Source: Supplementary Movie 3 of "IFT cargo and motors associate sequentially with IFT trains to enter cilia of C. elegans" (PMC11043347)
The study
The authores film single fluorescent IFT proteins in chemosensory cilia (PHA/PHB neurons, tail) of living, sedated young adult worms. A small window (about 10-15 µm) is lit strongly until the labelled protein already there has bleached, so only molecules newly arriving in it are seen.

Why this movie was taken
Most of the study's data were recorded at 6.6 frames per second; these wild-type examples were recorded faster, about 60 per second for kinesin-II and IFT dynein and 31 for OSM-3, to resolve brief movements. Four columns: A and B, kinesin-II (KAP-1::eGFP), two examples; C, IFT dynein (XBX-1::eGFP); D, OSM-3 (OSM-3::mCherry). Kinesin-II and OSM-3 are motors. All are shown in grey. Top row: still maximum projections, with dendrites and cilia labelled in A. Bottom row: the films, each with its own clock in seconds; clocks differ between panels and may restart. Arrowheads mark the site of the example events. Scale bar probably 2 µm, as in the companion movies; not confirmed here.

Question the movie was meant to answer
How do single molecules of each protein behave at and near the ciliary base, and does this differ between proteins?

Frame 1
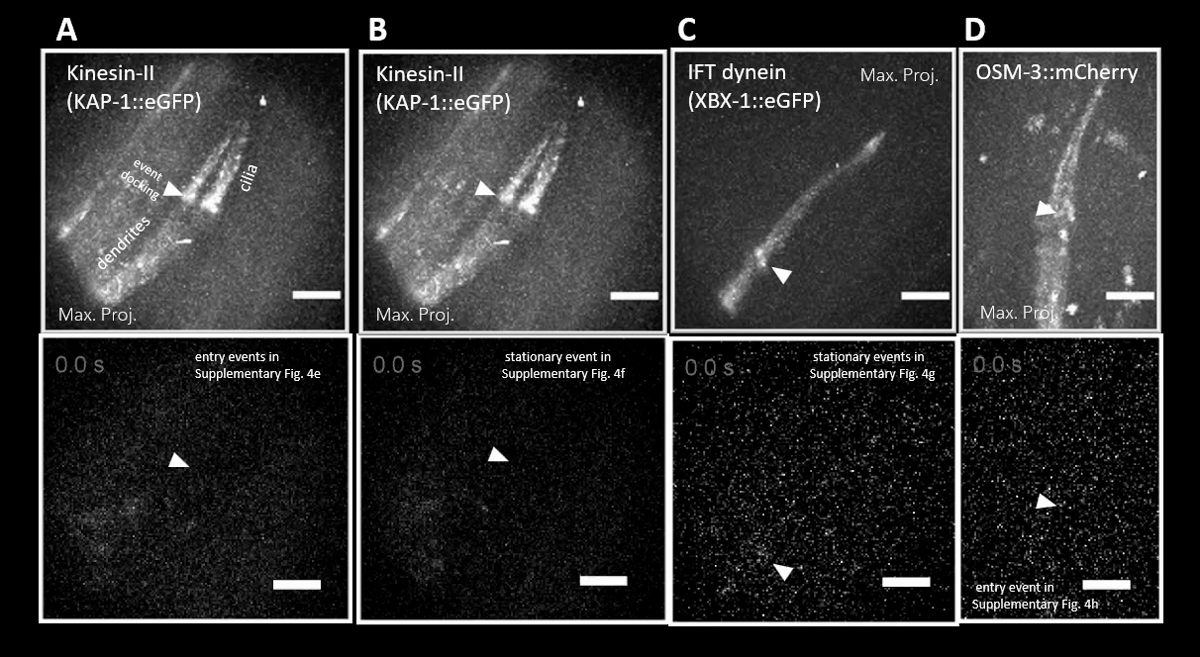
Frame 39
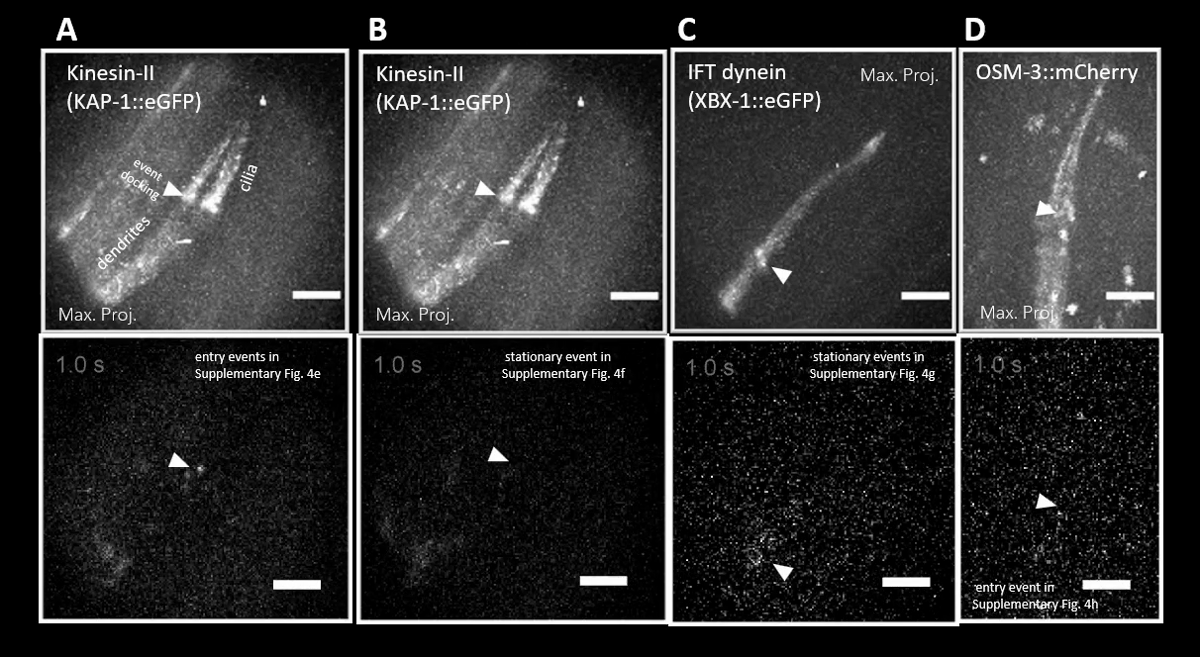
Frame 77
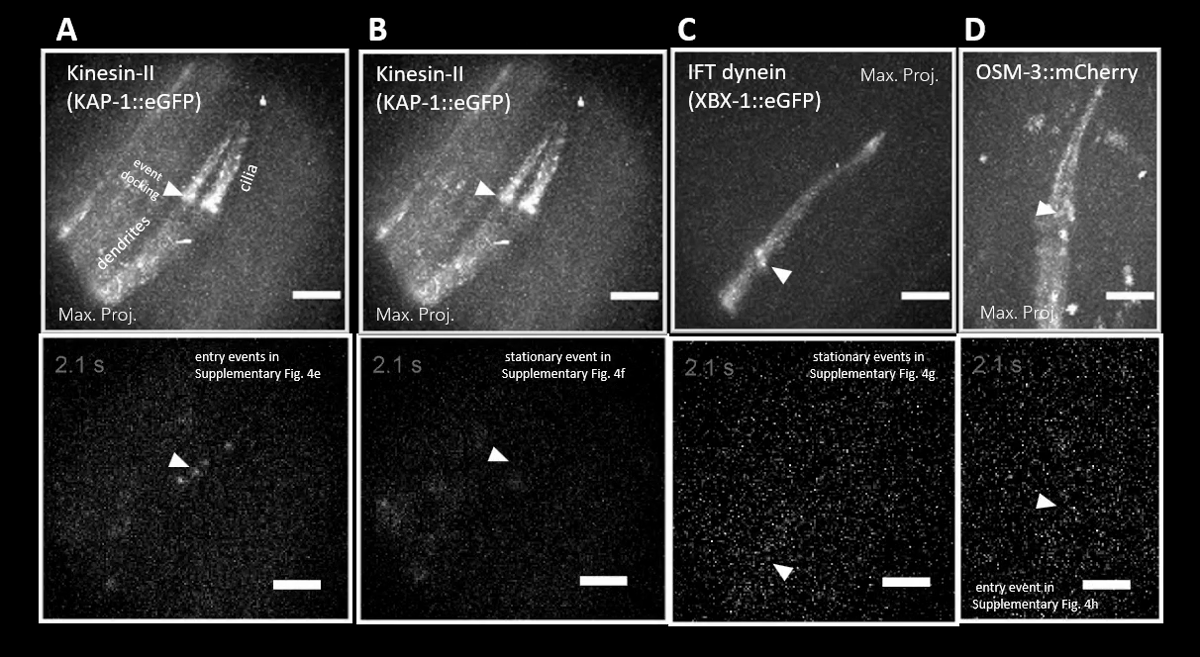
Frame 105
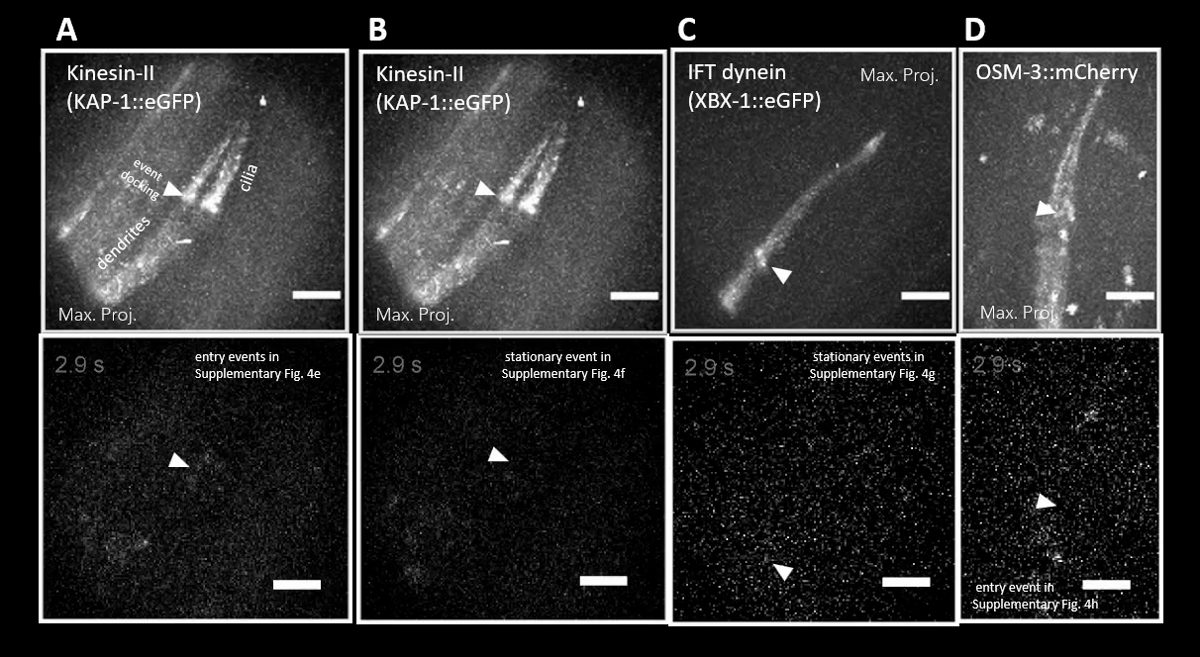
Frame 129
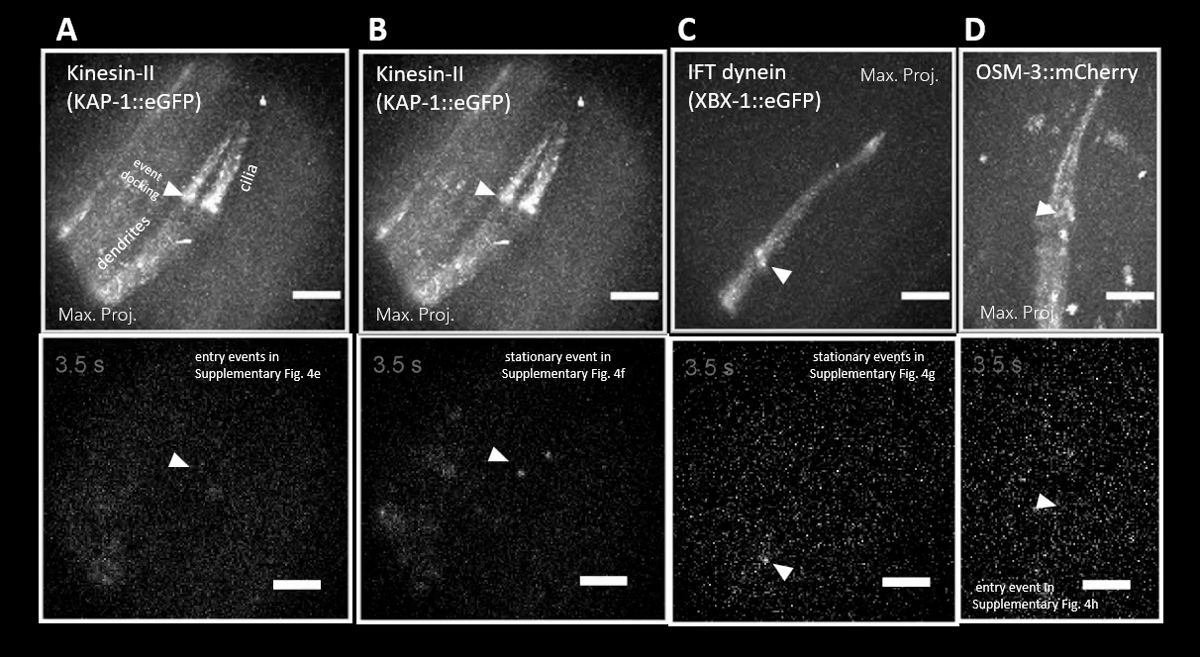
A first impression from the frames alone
OSM-3 covers its first micrometre two to three times faster than kinesin-II or dynein. Seen: kinesin-II in A creeps at about 0.3 µm/s over nearly 0.9 µm, and dynein in C leaves at about 0.2 µm/s. OSM-3 in D moves at about 0.8 µm/s from the start (if the bars are 2 µm). If all three rode the same slow trains through the transition zone, OSM-3 should creep too. Inference: OSM-3 may dock beyond the slowest part of the transition zone, or trains may speed up when OSM-3 engages. The notes treat this as general acceleration along the cilium and do not address the mismatch at equal distance.

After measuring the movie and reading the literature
OSM-3's extra speed is mostly a clock error
In this film one OSM-3 motor seems to enter the cilium almost three times faster than one kinesin-II motor, but its on-screen clock is about twofold wrong; corrected, the gap is about 1.1 to 1.5 times, a modest difference of the kind the paper already plots and explains.

First, what could not be tested. I had no raw frame times, no transition-zone marker and no two-colour film. The claim rests on one OSM-3 and two kinesin-II molecules, and the dynein half cannot be tested: that molecule moved about 0.2 µm.

Trains of IFT proteins carry motors and cargo across the transition zone at the ciliary base. If kinesin-II and OSM-3 ride the same trains, they should move alike. The first reader saw OSM-3 covering its first micrometre two to three times faster.

The tracks are real. Per movie frame, OSM-3 advances 24.1 nm and kinesin-II 8.3 nm over about 1 µm.

The times are not reliable. Every panel carries the same clock, 36.9 frames per second, yet OSM-3 was filmed at 31 and the others at 60. Panel D has no repeated frames, so 31 fps film cannot fill that clock. In the paper's kymographs of the same molecules, the time bars imply about 36 movie frames per second for kinesin-II and dynein but 18.5 for OSM-3. Both routes put D's relative timing wrong by about two. They disagree on absolute rate by 1.6 unless frames were dropped, so the ratio is firmer than the speeds. I infer that one timestamp setting was used throughout.

Using the kymograph bars, OSM-3 moves at 0.45 µm/s over its first micrometre and 0.63 beyond, against 0.30 for kinesin-II. The ratio is 1.1 over 0.4 µm and 1.5 over 0.9 µm. OSM-3 does creep at first: 0.32 against 0.28 µm/s in the first quarter micrometre. The later speed matches the paper's plateau of about 0.65; the printed-clock value, 1.27, does not. In Movie 2 the lead is 1.3-fold, five OSM-3 against six kinesin-II tracks, not significant alone (p = 0.10 one-sided). Its upper bound, 1.8, speaks against two- to threefold.

That OSM-3 is modestly faster is in the paper, from hundreds of tracks. Fig. 3i plots velocity against distance, and the text says kinesin-II is slower throughout. OSM-3 docks slightly deeper, 334 against 188 nm, which is at the start of the transition zone, not beyond it. A reviewer raised this very paradox; this film was part of the reply, and the authors blame kinesin-II hopping on and off trains. Deeper docking and acceleration as OSM-3 takes over are both published; one-colour film tests neither.

What is left is a labelling error: speeds should not be read from panel D's clock.

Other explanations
1. Real 2-3x higher OSM-3 speed over the whole first micrometre. For: printed clocks. Against: Fig. 3i, both timing routes and Movie 2 (upper bound of ratio 1.8). Probability 0.03. About 2x within the first 0.15 µm or so is plotted in Fig. 3i.
2. OSM-3 docks beyond the slowest part. For: paper gives 334 ± 39 vs 188 ± 20 nm; a 0.15-0.3 µm shift lowers my corrected ratio only from 1.5 to 1.5-1.3. Against its explaining everything: Fig. 3i aligns by distance and OSM-3 is still faster. Minor contributor, published.
3. Trains speed up when OSM-3 engages. For: authors' handover model. Against: kinesin-II also accelerates there, and near the base OSM-3 alone (kap-1) is slower, not faster. Not testable in one colour.
4. Scatter between molecules or worms. n = 1 OSM-3 track here; in Movie 2 speeds overlap, kinesin-II 0.17-0.40 and OSM-3 0.22-0.40 µm/s. Scatter could account for the corrected gap in these films; it cannot account for the 419 vs 311 track difference in the paper.
5. Wrong length scale in one panel. Against: all bars 47 px; D path 5.6-6 µm here, 6.7 µm by eye in Fig. 4h. The shortfall is similar in A, so the ratio holds.

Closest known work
PMC11043347 (source, opened) is the nearest: same comparison at equal distance, same direction, 311 kinesin-II, 419 OSM-3 and 666 dynein tracks; size about 2x at the base and about 1.2-1.3x over most of the first micrometre, not 2-3x. Nothing biological is left as new; only the clock discrepancy in panel D.
PMC11970479 (passages read): same group and cilia; IFT-A, IFT-B, BBSome and dynein share one velocity profile, about 0.4 µm/s by 0.6 µm and rising steeply after 1.1 µm; no OSM-3 comparison in the passages read.
PMC5331336 (passages read): IFT dynein; notes earlier reports of slowing in the transition zone for IFT-B, OSM-3 and kinesin-II; ensemble, not single molecules at entry.
PMC7018031 (abstract only, not opened): OSM-3 fast and processive, kinesin-II slow and less processive.

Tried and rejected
- Duplicate-frame search in D, to see whether 31 fps film was padded to 36.9: none. The same kind of test finds duplicates in Movie 2 A and B, so the negative counts.
- Periodicity of frame similarity, to find dropped frames: peaks near 0.33-0.35 cycles/frame in A-C (the strongest peak in A and C is a slow drift); none significant in D. Supporting only.
- Movie 2 as independent proof that OSM-3 is faster: not significant. Its binned profile (kinesin-II 0.09, 0.16, 0.30, 0.35; OSM-3 0.20, 0.27, 0.35, 0.39 µm/s) depends on a base set by eye and pools points within tracks.
- Kinesin-II's last quarter micrometre in A is slightly faster than corrected OSM-3 (0.56 vs 0.52 µm/s), against a constant lead.
- Dynein as a third equal-distance comparison: rejected, it moved about 0.2 µm.
- First bar-length script failed, repeated in a check. Movie 2 bar widths were contaminated by the frame; 74 px = 2 µm was read by eye.
- Movie 4 (kap-1) viewed, not tracked.

